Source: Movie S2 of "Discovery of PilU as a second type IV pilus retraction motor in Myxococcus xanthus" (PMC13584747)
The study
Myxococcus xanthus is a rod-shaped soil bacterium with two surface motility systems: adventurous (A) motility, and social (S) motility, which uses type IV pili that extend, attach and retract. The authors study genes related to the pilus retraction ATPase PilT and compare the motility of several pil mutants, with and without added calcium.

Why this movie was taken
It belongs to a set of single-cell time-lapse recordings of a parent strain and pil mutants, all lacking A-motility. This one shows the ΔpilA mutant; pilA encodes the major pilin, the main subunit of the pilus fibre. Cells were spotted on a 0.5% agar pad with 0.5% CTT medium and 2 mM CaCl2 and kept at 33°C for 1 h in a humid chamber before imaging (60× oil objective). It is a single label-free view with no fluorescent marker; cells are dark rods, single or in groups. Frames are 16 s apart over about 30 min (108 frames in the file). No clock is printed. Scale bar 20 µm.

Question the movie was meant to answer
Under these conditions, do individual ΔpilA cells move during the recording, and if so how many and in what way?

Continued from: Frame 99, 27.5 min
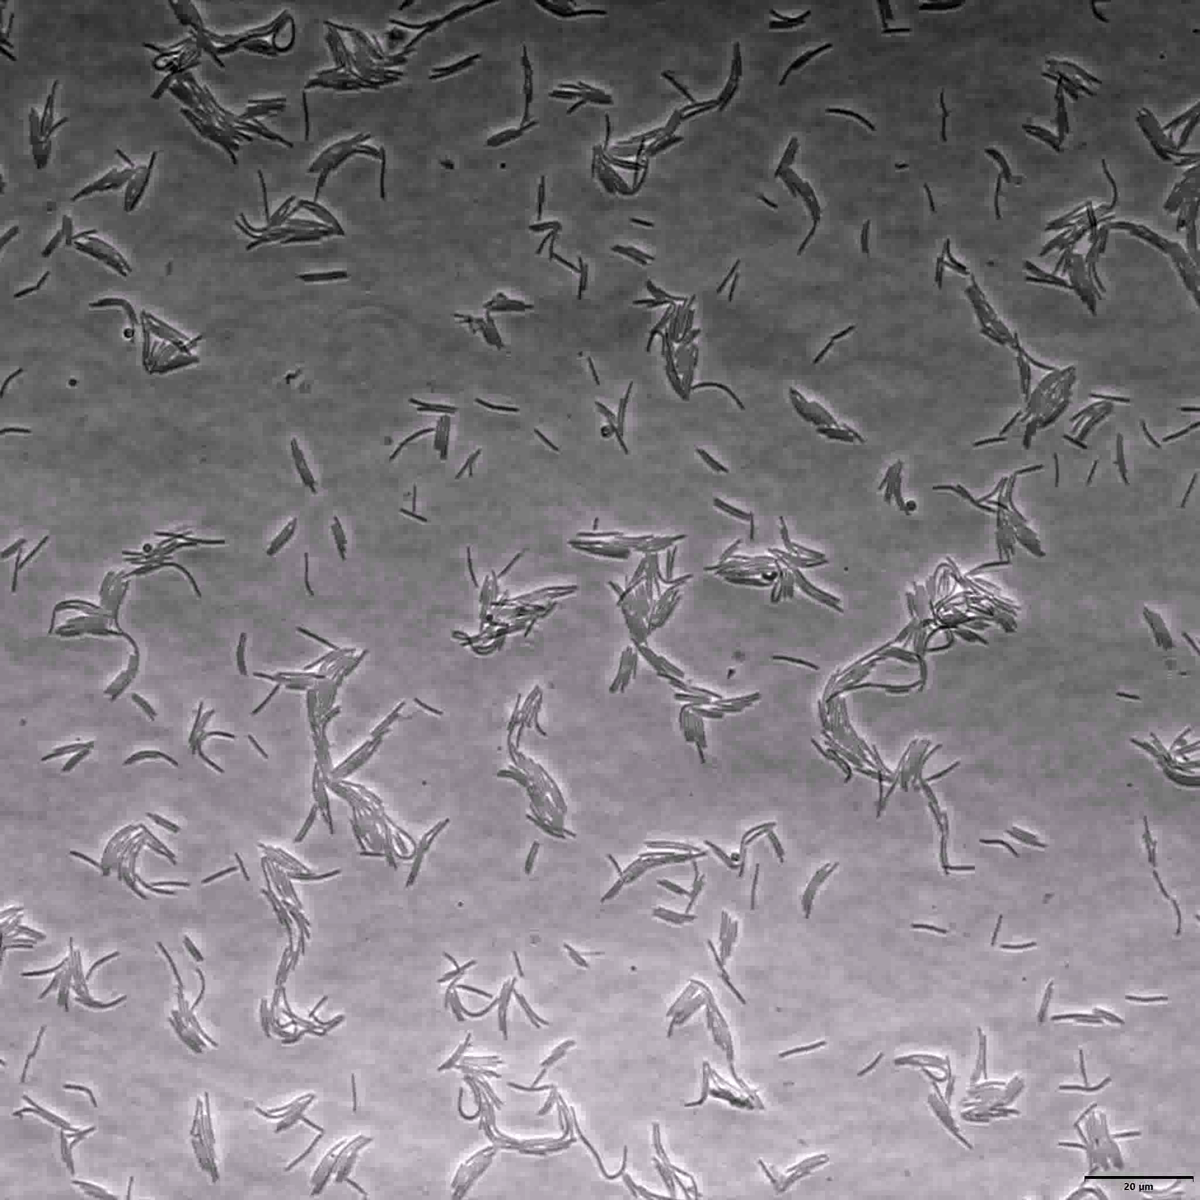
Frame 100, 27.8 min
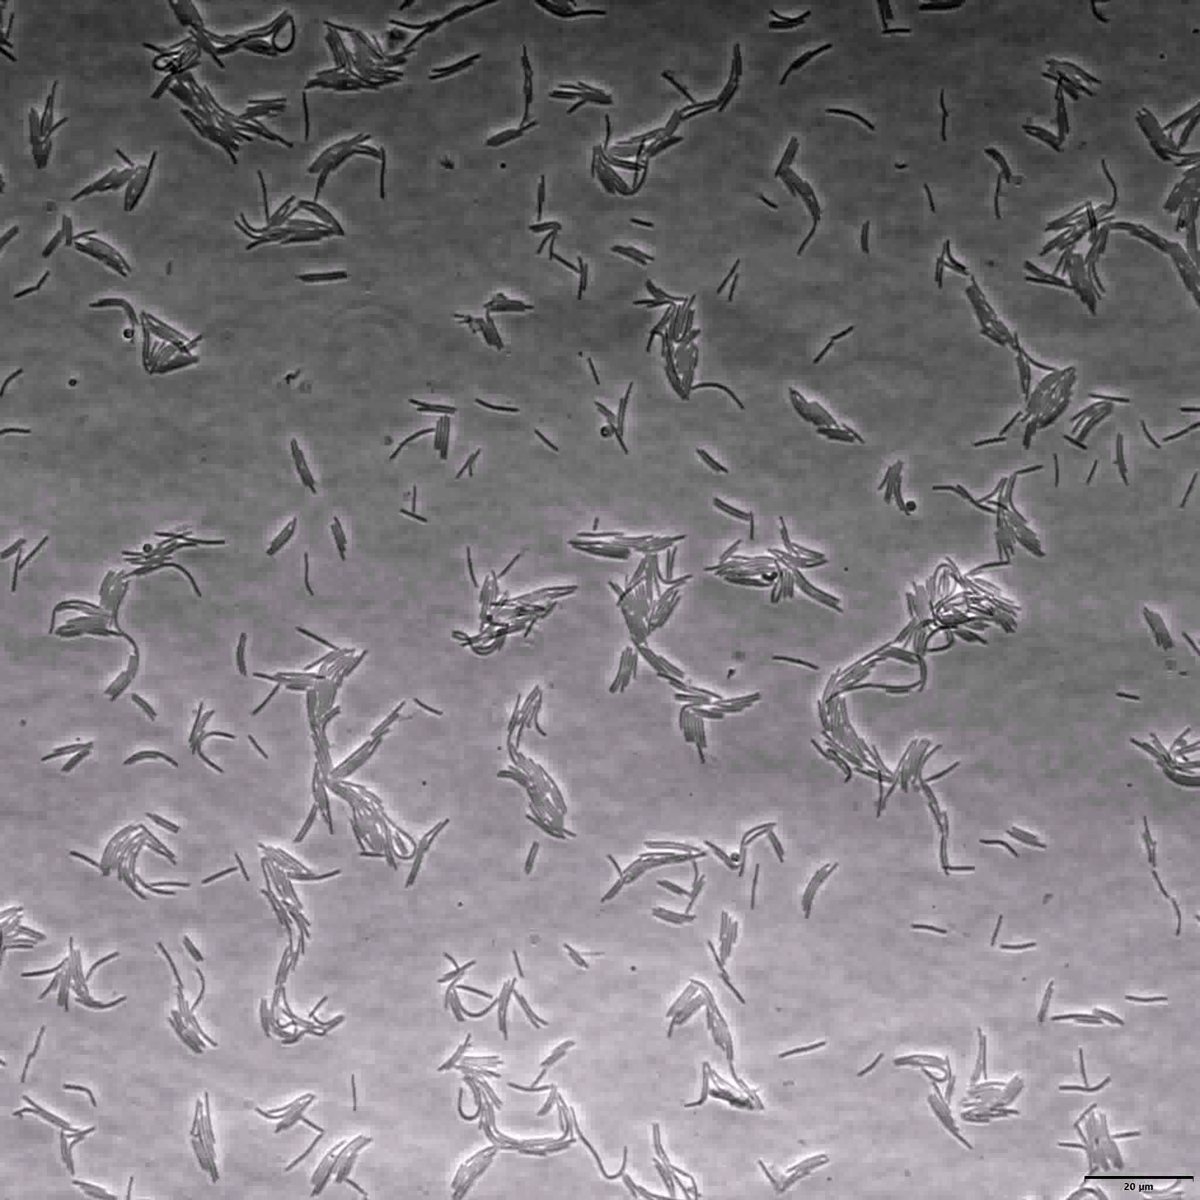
The ΔpilA cells do not visibly move between 27.5 and 27.8 min. Lone rods, raft members and the free ends of chains keep their positions and angles, and even pairs touching only at their tips stay joined at the same angle.

These tip contacts are a small extra check. A pilus extends from a cell pole, so a cell pulling on its neighbour should shorten the gap or swing one of the pair around, and neither happens here. That fits cells with no PilA fibre to pull on, although 16 seconds could miss a rare pull and adhesion could resist a weak one. The contacts probably persist through adhesion or incomplete separation after division, which this label-free view cannot tell apart.

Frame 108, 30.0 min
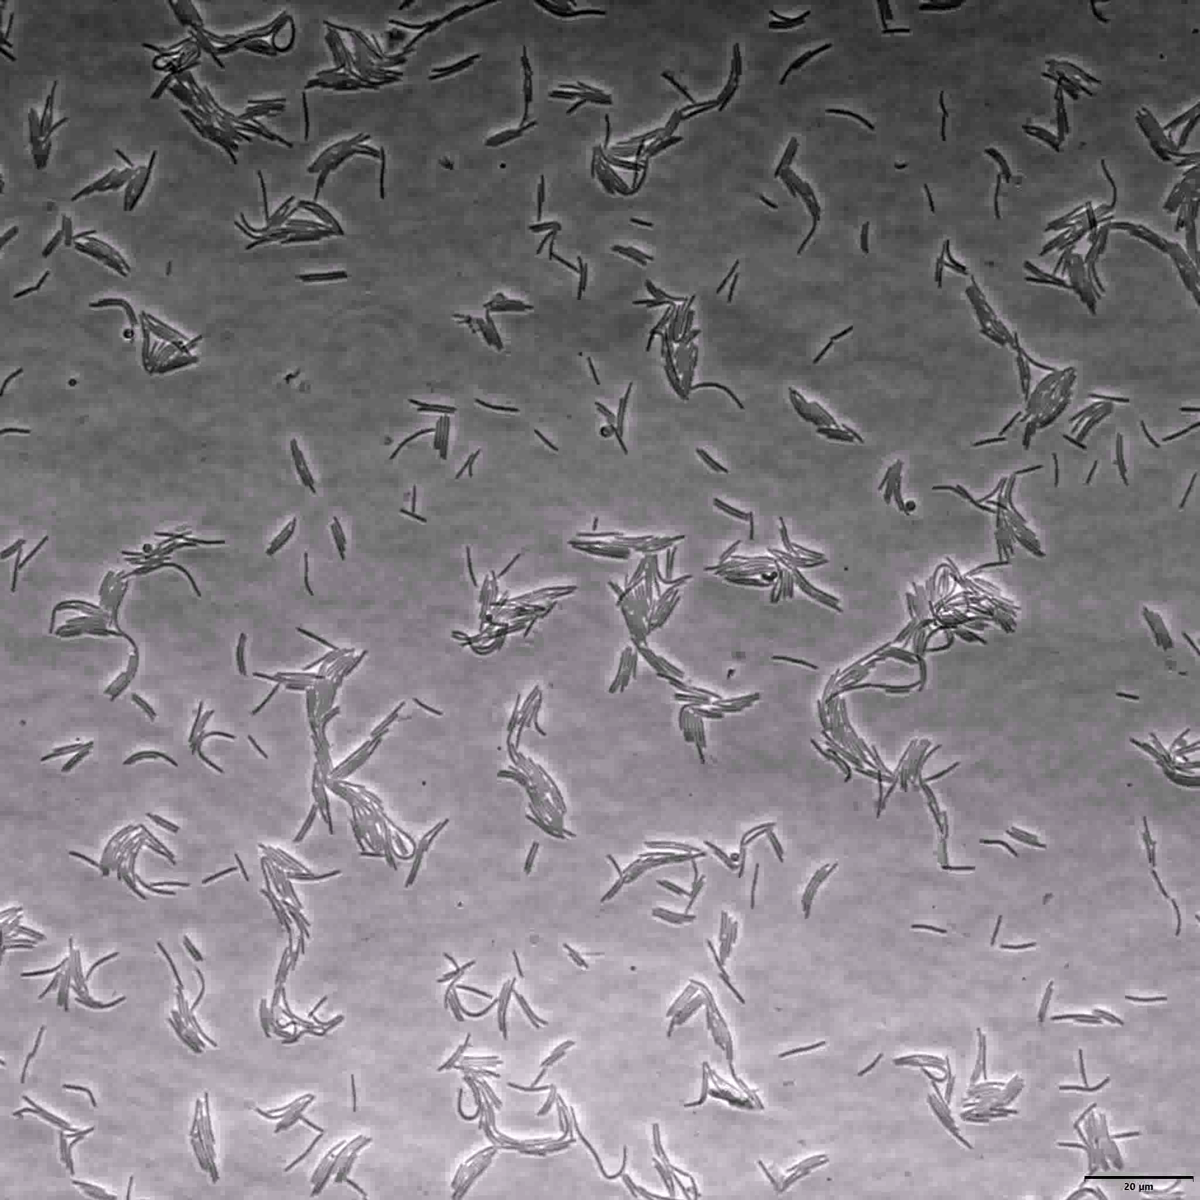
The ΔpilA cells end the recording without translocating, but one more cell loses its integrity. In an L-shaped group, a rod draws in its lower end, darkens and widens at 29.4 to 29.7 min, and by 30.0 min has become a pale ghost. The loss of contrast suggests that its dense cytoplasm has leaked out, so this is probably another lysis, caught as the recording ends. Every other lone rod, raft member and chain end keeps its position and angle. Of several hundred cells, none makes a recognisable run; the clear changes across the movie are the deaths of single cells.

This gives the mutant set a baseline. With A-motility absent and the major pilin gone, growth, cell-to-cell adhesion and the liquid film do not visibly carry cells along, even with 2 mM calcium. If another pil mutant moves under these same conditions, that movement would therefore probably need PilA, and thus perhaps pili, even if its PilT is altered. Testing that directly would require removing pilA from the moving strain.

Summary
*Myxococcus xanthus* S-motility needs a fibre that extends from the pole, attaches to a surface or a neighbour's polysaccharide, and is retracted by PilT. These cells lack A-motility and PilA, so the traction-bearing fibre is missing. From 0 to 30 min, lone rods, rafts, bent chains and loops hold their places, and no cell makes a recognisable run or reversal. By the end the whole field has shifted together by about half a micrometre, which is drift; relative to one another, lone rods stay within about 0.2 µm.

The clear changes are deaths. Rods round up into dark bodies, up to about 2 µm across, and vanish within about a minute at 2.5–3.1 min in a large raft, at 9.5–10.1 min in a small crescent raft after the rod had bowed outward for about a minute, and at 23.2–23.8 min in a side-by-side pair. A projecting rod disappears at about 3 min, and another rod darkens and turns pale at 29.4–30.0 min; these are probably further lyses. One elongated raft also resettles by less than about a micrometre.

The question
Individual ΔpilA cells do not visibly translocate: I count none among several hundred, whether isolated or touching. All 27 of the best-separated rods that could be followed stayed in place. In the companion recording of the pilA-positive parent on the same kind of pad, only 13 of 109 lone rods still matched their starting places at the end, so the pad permits movement and loss of PilA is the likeliest cause. The ΔpilT companion recording is also immobile by this measure, as expected if movement needs retraction of a PilA fibre.

The movie answers clearly for sustained or sizeable movement and only partly for submicrometre twitches. Reduced exopolysaccharide, known in pilA mutants (PMC5544727), could contribute and is not separated here. Speeds depend on the stated frame interval; companion recordings that carry a clock run somewhat slower than 16 s per frame.

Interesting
First, about five of several hundred cells appear to lyse in 30 min. Rounding before bursting suggests sudden failure of the cell wall. In *Pseudomonas* a prophage endolysin does this (PMC4834629), and in *M. xanthus* a toxin passed between touching cells can cause rounding and lysis (PMC5562445); spotting stress or light are simpler possibilities. All five cells were in groups, but most cells are. I am confident of three and less so of two. A membrane-impermeant DNA dye, with the parent strain scored alongside, would test the cause and whether the pilA deletion matters.

Second, lone rods show no measurable lengthening: their median length is unchanged to within a few per cent, whereas a 5 h doubling time predicts about 7%. Growth may be slow on this dilute medium, but focus changes limit the measurement. Longer recordings or a cell-wall label would settle it.

Third, sharply bent cells and closed loops persist throughout. Adhesion may hold elastic cells bent, or the curvature may be built into the wall. I am sure they persist, not why. Lifting cells off with flow would show whether they straighten, and exopolysaccharide staining could show what holds them.

